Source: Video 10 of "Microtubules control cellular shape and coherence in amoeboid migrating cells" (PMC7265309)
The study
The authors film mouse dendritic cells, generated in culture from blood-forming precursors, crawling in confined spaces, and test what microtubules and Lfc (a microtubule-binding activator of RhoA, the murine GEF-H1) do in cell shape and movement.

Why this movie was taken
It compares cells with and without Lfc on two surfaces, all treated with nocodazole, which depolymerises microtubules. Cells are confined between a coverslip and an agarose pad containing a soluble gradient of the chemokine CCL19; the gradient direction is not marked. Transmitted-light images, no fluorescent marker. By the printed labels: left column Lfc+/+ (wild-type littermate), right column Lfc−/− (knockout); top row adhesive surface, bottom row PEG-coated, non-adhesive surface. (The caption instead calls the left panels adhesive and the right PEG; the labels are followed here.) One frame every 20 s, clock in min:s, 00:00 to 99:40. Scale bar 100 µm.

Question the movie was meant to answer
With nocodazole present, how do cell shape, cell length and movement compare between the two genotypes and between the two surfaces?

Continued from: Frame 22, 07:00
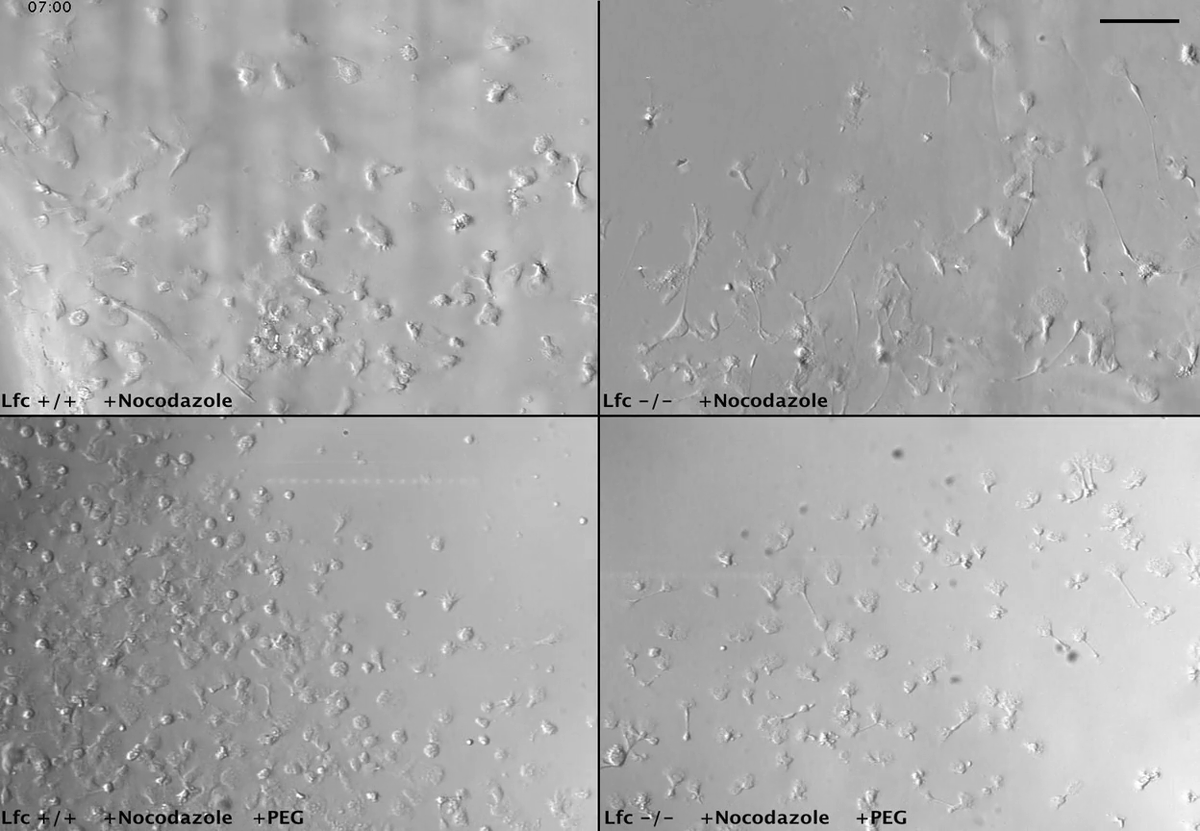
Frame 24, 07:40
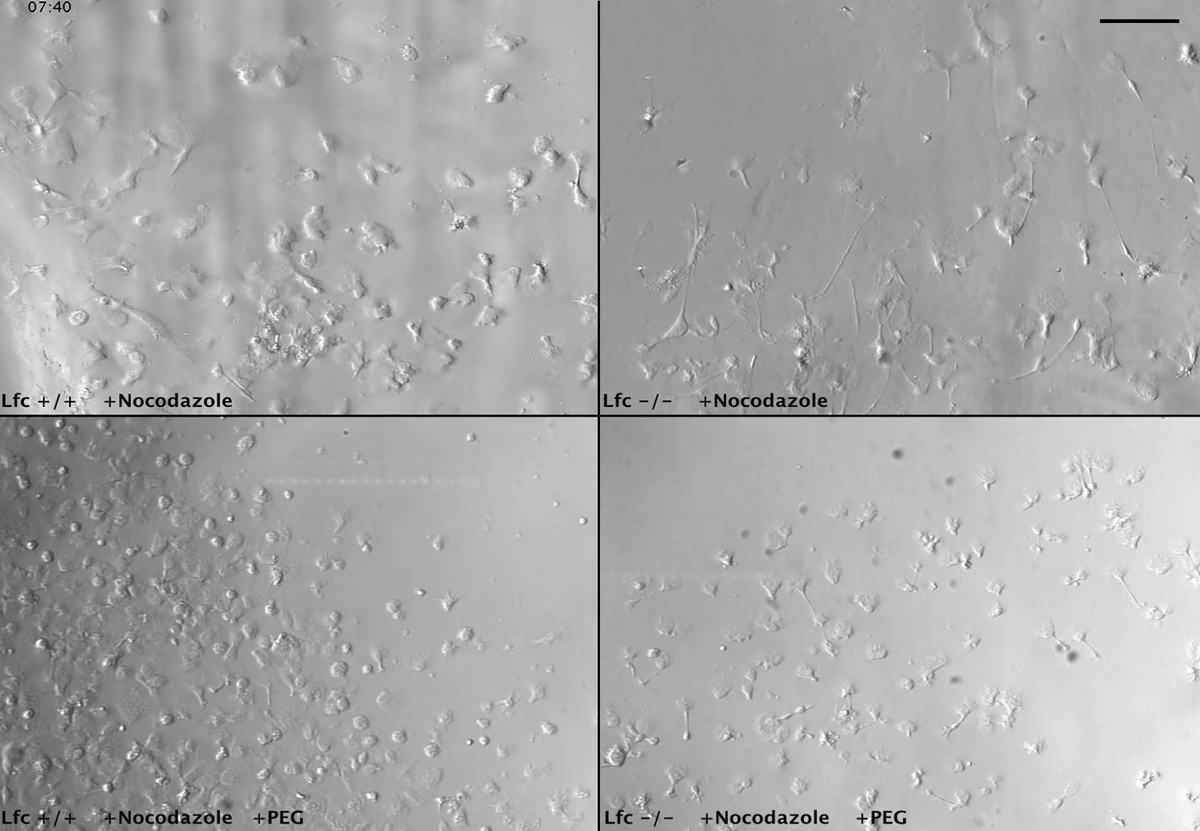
Knockout fronts keep spreading and reorganising while the longest processes behind them hold, yet compact knockouts carry their rears along. On the adhesive surface, a broad, smooth body near the top becomes a smaller, branched and ruffled one, while the long thread below it stays in place. Beside it, a neighbour's front broadens sideways above an almost unchanged stalk. Actin-driven protrusion is probably being redistributed at these fronts, with the rears still held by weak contraction or anchorage. Two compact cells on the same surface, with only short tails, shift another 5 µm or so toward the sparser field, so front activity does become whole-cell movement where the rear is not anchored. On PEG, a ruffled knockout group in the lower part widens its lobes toward the elongated cell beside it, whose length barely changes.

Wild-type cells also protrude: on the adhesive surface, one above the large clump spreads into a broader, many-lobed body without drawing out a tail. Compactness there therefore need not mean that protrusion is blocked; strong contraction may simply keep the cell together. Wild-type cells on PEG stay mostly rounded, with little net displacement.

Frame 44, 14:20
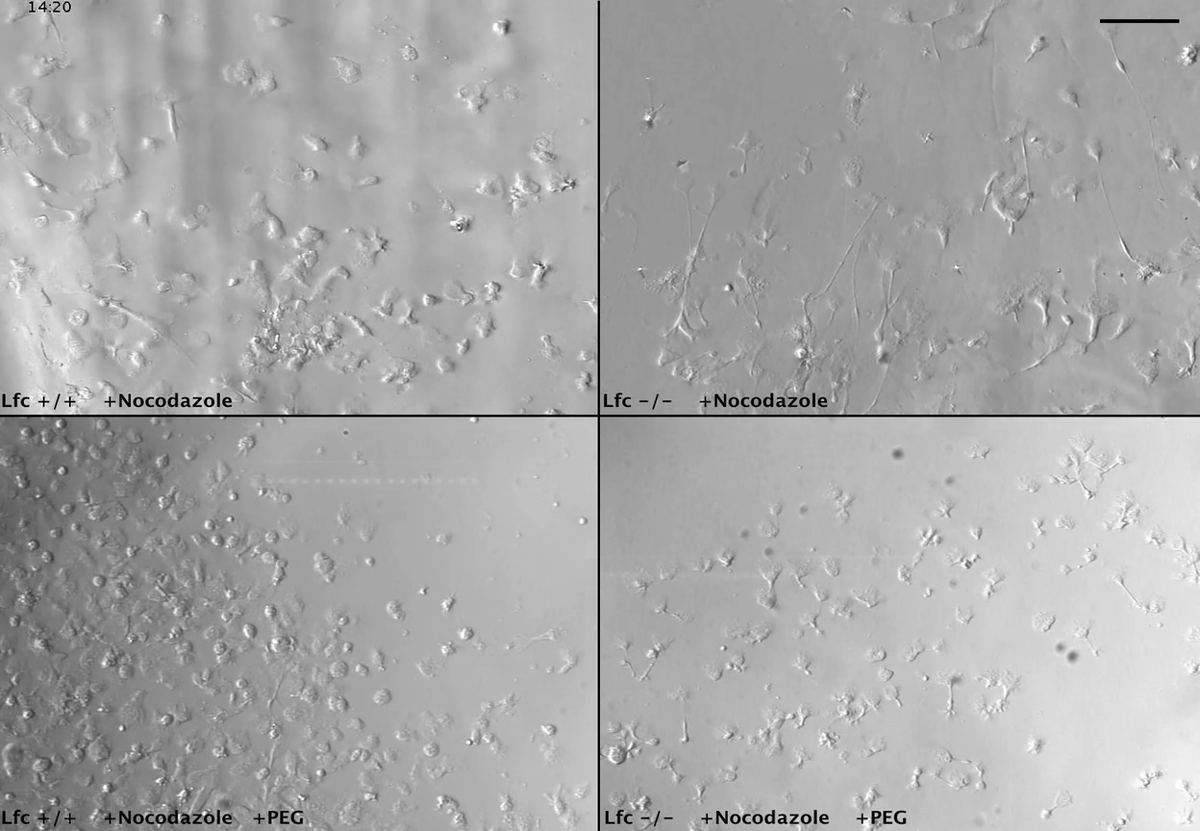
Over this longer interval, knockout cells on the adhesive surface clearly advance, and all toward the sparser part of the field. Two compact, pear-shaped cells travel about 60 and 70 µm, roughly 9 to 11 µm per minute, and leave no long tail. One long cell extends its upper end while its thick lower end stays put. At the top edge, a branched group moves on with its stalk following. Near the left clusters, thin processes now reach beyond the earlier fan-shaped front. Protrusion thus keeps a steady direction, and what varies is whether the rear lets go. The shared direction may reflect CCL19 sensing.

On the same surface, one wild-type cell pulls a branched outline into a short rod and moves about 40 µm without leaving a tail, consistent with effective contraction. Others near the clump elongate moderately. Wild-type moves point in many directions.

On PEG, one small knockout fan advances about 30 µm whole, one cell forms a fan on a straight stalk, and others keep short tails or rebranch; none approaches the longest adhesive lengths. Wild-type cells there stay mostly rounded, with little net displacement.

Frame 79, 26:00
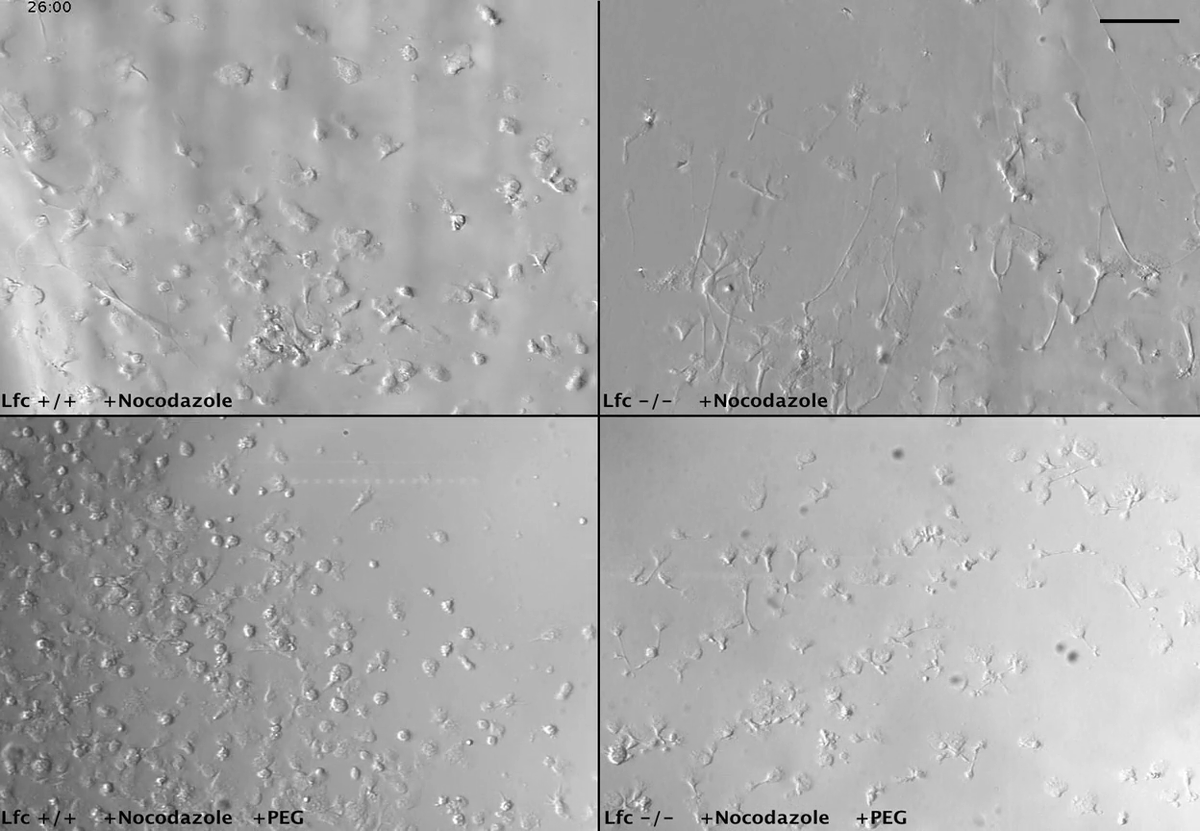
The long knockout cells on the adhesive surface keep lengthening because their fronts travel while their rears stay put. The long cell toward the right carries its upper end about 65 µm further, roughly 5 to 6 µm per minute, while its thick lower end hardly moves, so it now spans well over 200 µm. Below it, short bodies are drawn into a long, forked network, probably several cells in contact. Retraction without Lfc still occurs: the ring-like group above condenses into a narrow, knotted mass.

Wild-type cells on the same surface elongate reversibly. One above the large clump stretches into a sausage shape, then gathers into a lobed star almost in place, as expected if strong contraction keeps limiting length. A long outline near the left edge persists, so the limit is not absolute.

On PEG, the knockout fan-on-a-stalk moves about 40 µm by 23:00 with the base of its stalk following, then shortens into a branched body. A new stalk of roughly 60 µm forms in another group, and branched chains appear. Weak anchorage probably lets residual contraction free these rears, so whole cells can move on. Wild-type cells there remain mostly rounded, with little net advance.

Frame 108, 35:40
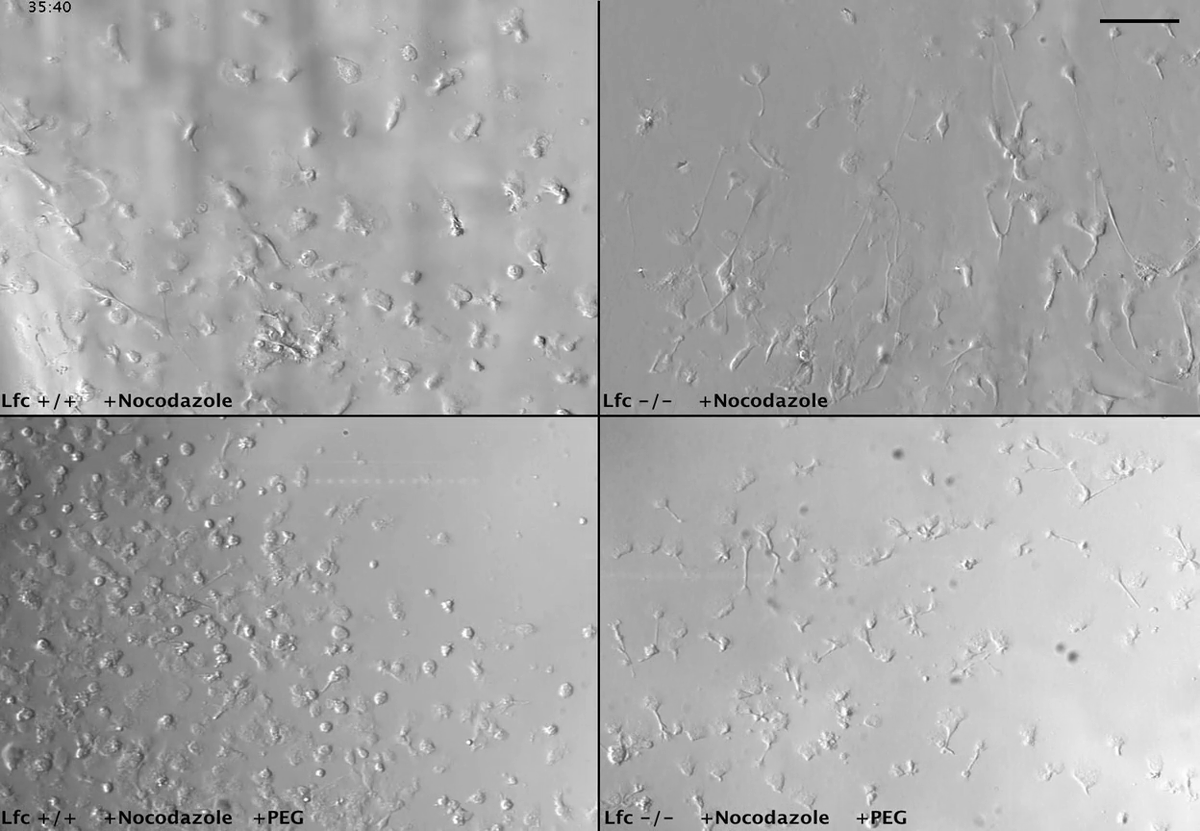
Some knockout rears now release after long delays, so without Lfc retraction appears late and uneven rather than absent. On the adhesive surface, the long cell toward the right moves its upper end about 40 µm further. Its thick lower part stays behind, linked by an increasingly thin process. Below it, the forked network pulls apart: a fan-shaped front advances while a lower arm becomes a separate short body. The knotted mass above sends out long branches again, so condensation did not last. Residual contraction probably competes with continuing protrusion and anchorage.

On PEG, one knockout fan-on-a-stalk advances roughly 45 µm with its tail following, evidence that low adhesion can permit whole-cell movement. Other fans and short tails form, and the branched chain in the upper group probably includes several cells.

The star-shaped wild-type cell above the adhesive clump draws in its arms and shifts slightly, while a neighbour becomes worm-like, so moderate lengthening still occurs. Wild-type cells on PEG remain mostly rounded, with little net advance.

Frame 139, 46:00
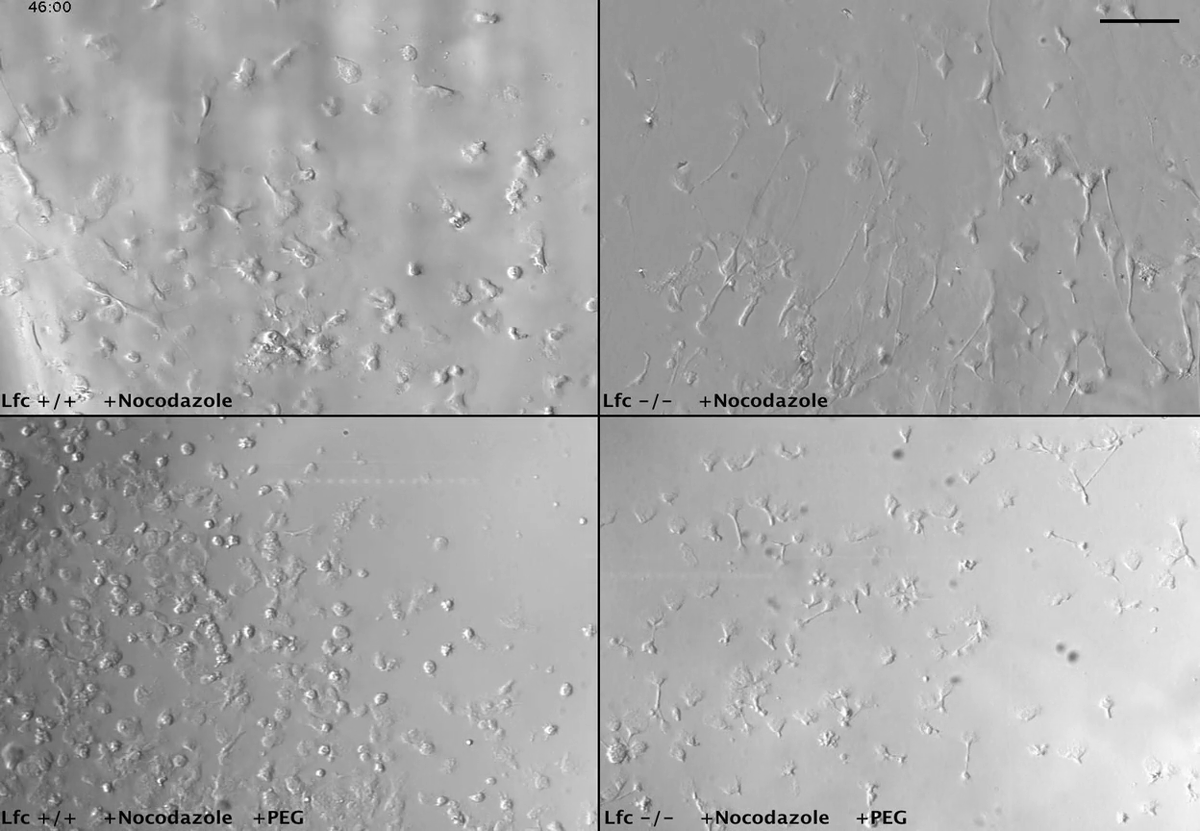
Wild-type cells can elongate and still keep their ends coordinated. On the adhesive surface, the worm-like cell above the clump travels roughly 50 to 60 µm toward the sparser field. It stays compact enough to leave no long process and ends as a short Y-shaped body, as expected if strong contraction pulls the rear in. A wild-type neighbour advances less, trailing a short, thin tail, so rear retraction is not perfect.

Among knockout cells on the same surface, the long cell comes apart. Its front body keeps advancing, by about 45 µm, while the thread behind it thins and fades and the thick lower part is left as a separate spindle. Either a single cell has parted or the outline had joined two. A nearly continuous outline now runs more than 250 µm below, but through bodies that were separate before, so this is probably a chain of cells. The knotted mass loses its upper branches and gathers into a ragged chain, again showing late, partial retraction.

On PEG, a stalked knockout moves about 50 µm, roughly 5 µm per minute, with the base keeping pace and the stalk shortening a little, supporting easier rear release at low adhesion. Wild-type cells there remain mainly rounded, with little net advance, although a few elongate.

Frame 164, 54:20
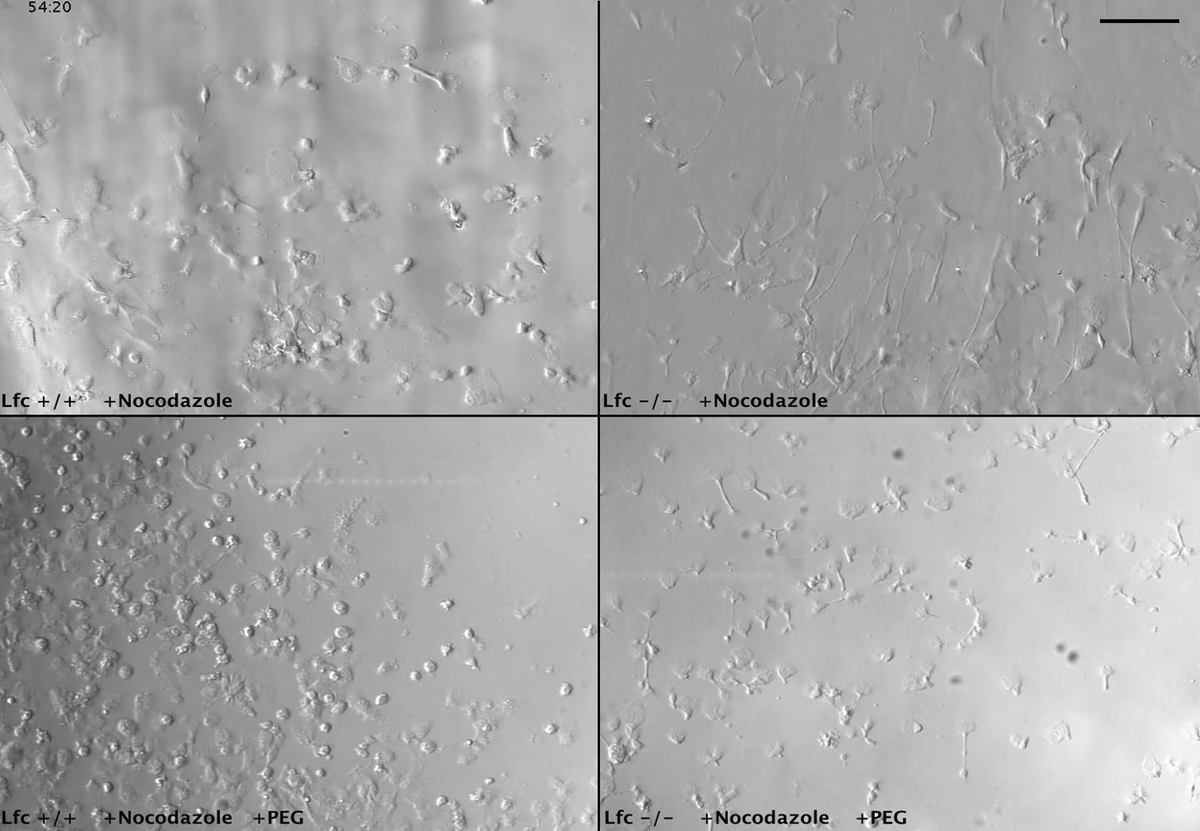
Contraction and protrusion keep alternating in wild-type cells, so elongation there is reversible. On the adhesive surface, a lobed cell above the clump draws out into a crescent and regains a compact, lobed outline within about a minute and a half. A lobed neighbour becomes worm-like just as quickly but stays long. The clump loosens as branches spread from its upper side. Strong RhoA–myosin activity probably limits length by pulling ends back, not by blocking protrusion.

Knockout fronts on that surface continue toward the sparser field. One fan-shaped front appears to advance about 70 µm, trailing a thin process, and more long, parallel processes fill the middle. The long outline on the right loses its lowest stretch, supporting the chain reading and showing that links can still release.

On PEG, the stalked knockout that moved before travels about 50 µm further with its base, still at 5 to 6 µm per minute, so protrusion and rear release are matched in this cell. Elsewhere knockouts rebranch, a star-shaped group disperses, and another straight stalk persists without moving its base. A few wild-type cells there become worm-like, but most stay rounded with little net displacement.

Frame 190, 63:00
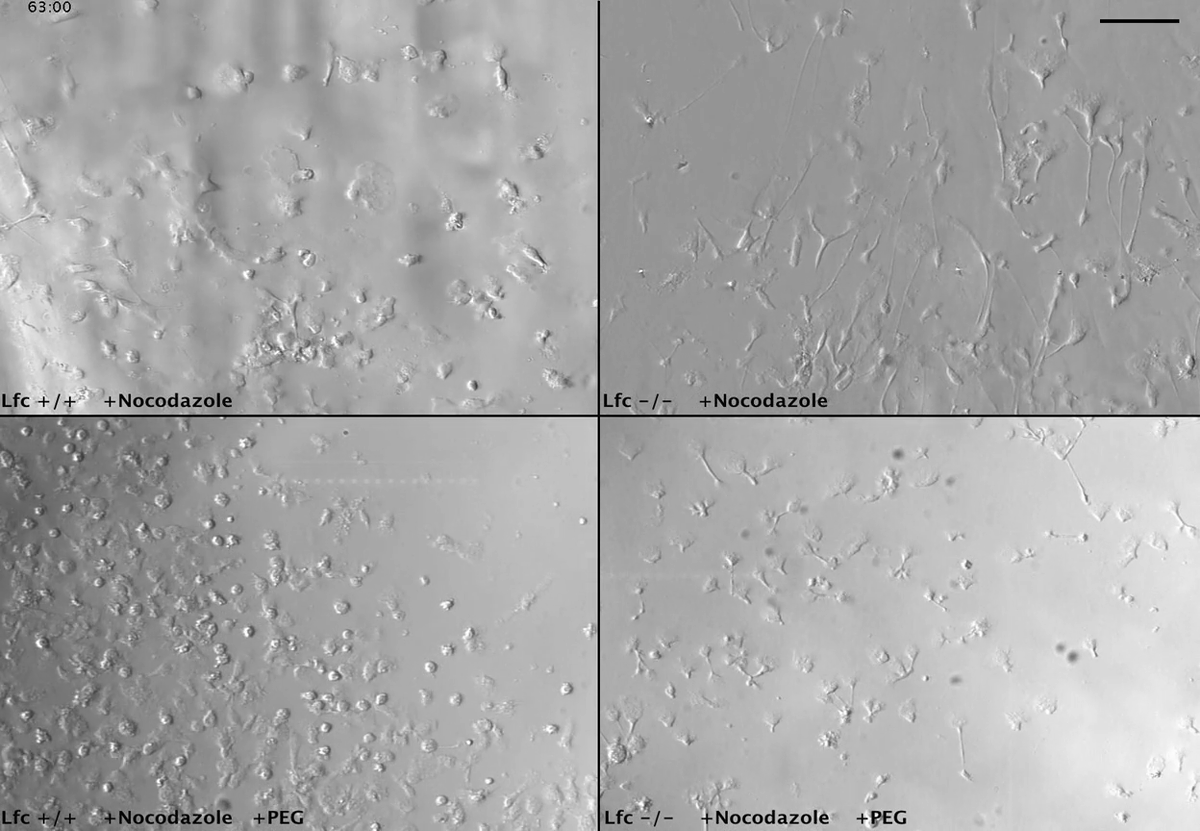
Loss of tail length and loss of polarity look like separate things here, because one wild-type cell on the adhesive surface spreads in all directions. Right above the clump, an irregular cell flattens within a few minutes into a thin disc roughly 60 µm across. Actin can thus push its whole edge outward without drawing a tail, supporting the view that contraction does not simply block protrusion. Nearby, worm-like cells gather into lobed bodies and a branched cell leaving the clump soon compacts, but one lobed body then draws out into a curved outline of about 110 µm, perhaps two cells in contact. Wild-type length is limited, not capped.

Knockout fronts there still outrun their rears. One opens into a many-fingered fan, tens of micrometres ahead, while its stalk base barely moves, stretching to about 130 µm. Another long process bows into an arc, perhaps because tension along it is low.

On PEG, one knockout stalk lengthens from about 40 to 65 µm because its branched front moves away from a base that has not shifted for over 20 minutes. Another stalked cell moves on whole, by about 40 µm, so anchorage varies between cells on the same surface. Wild-type cells there remain mainly rounded, with little net advance.

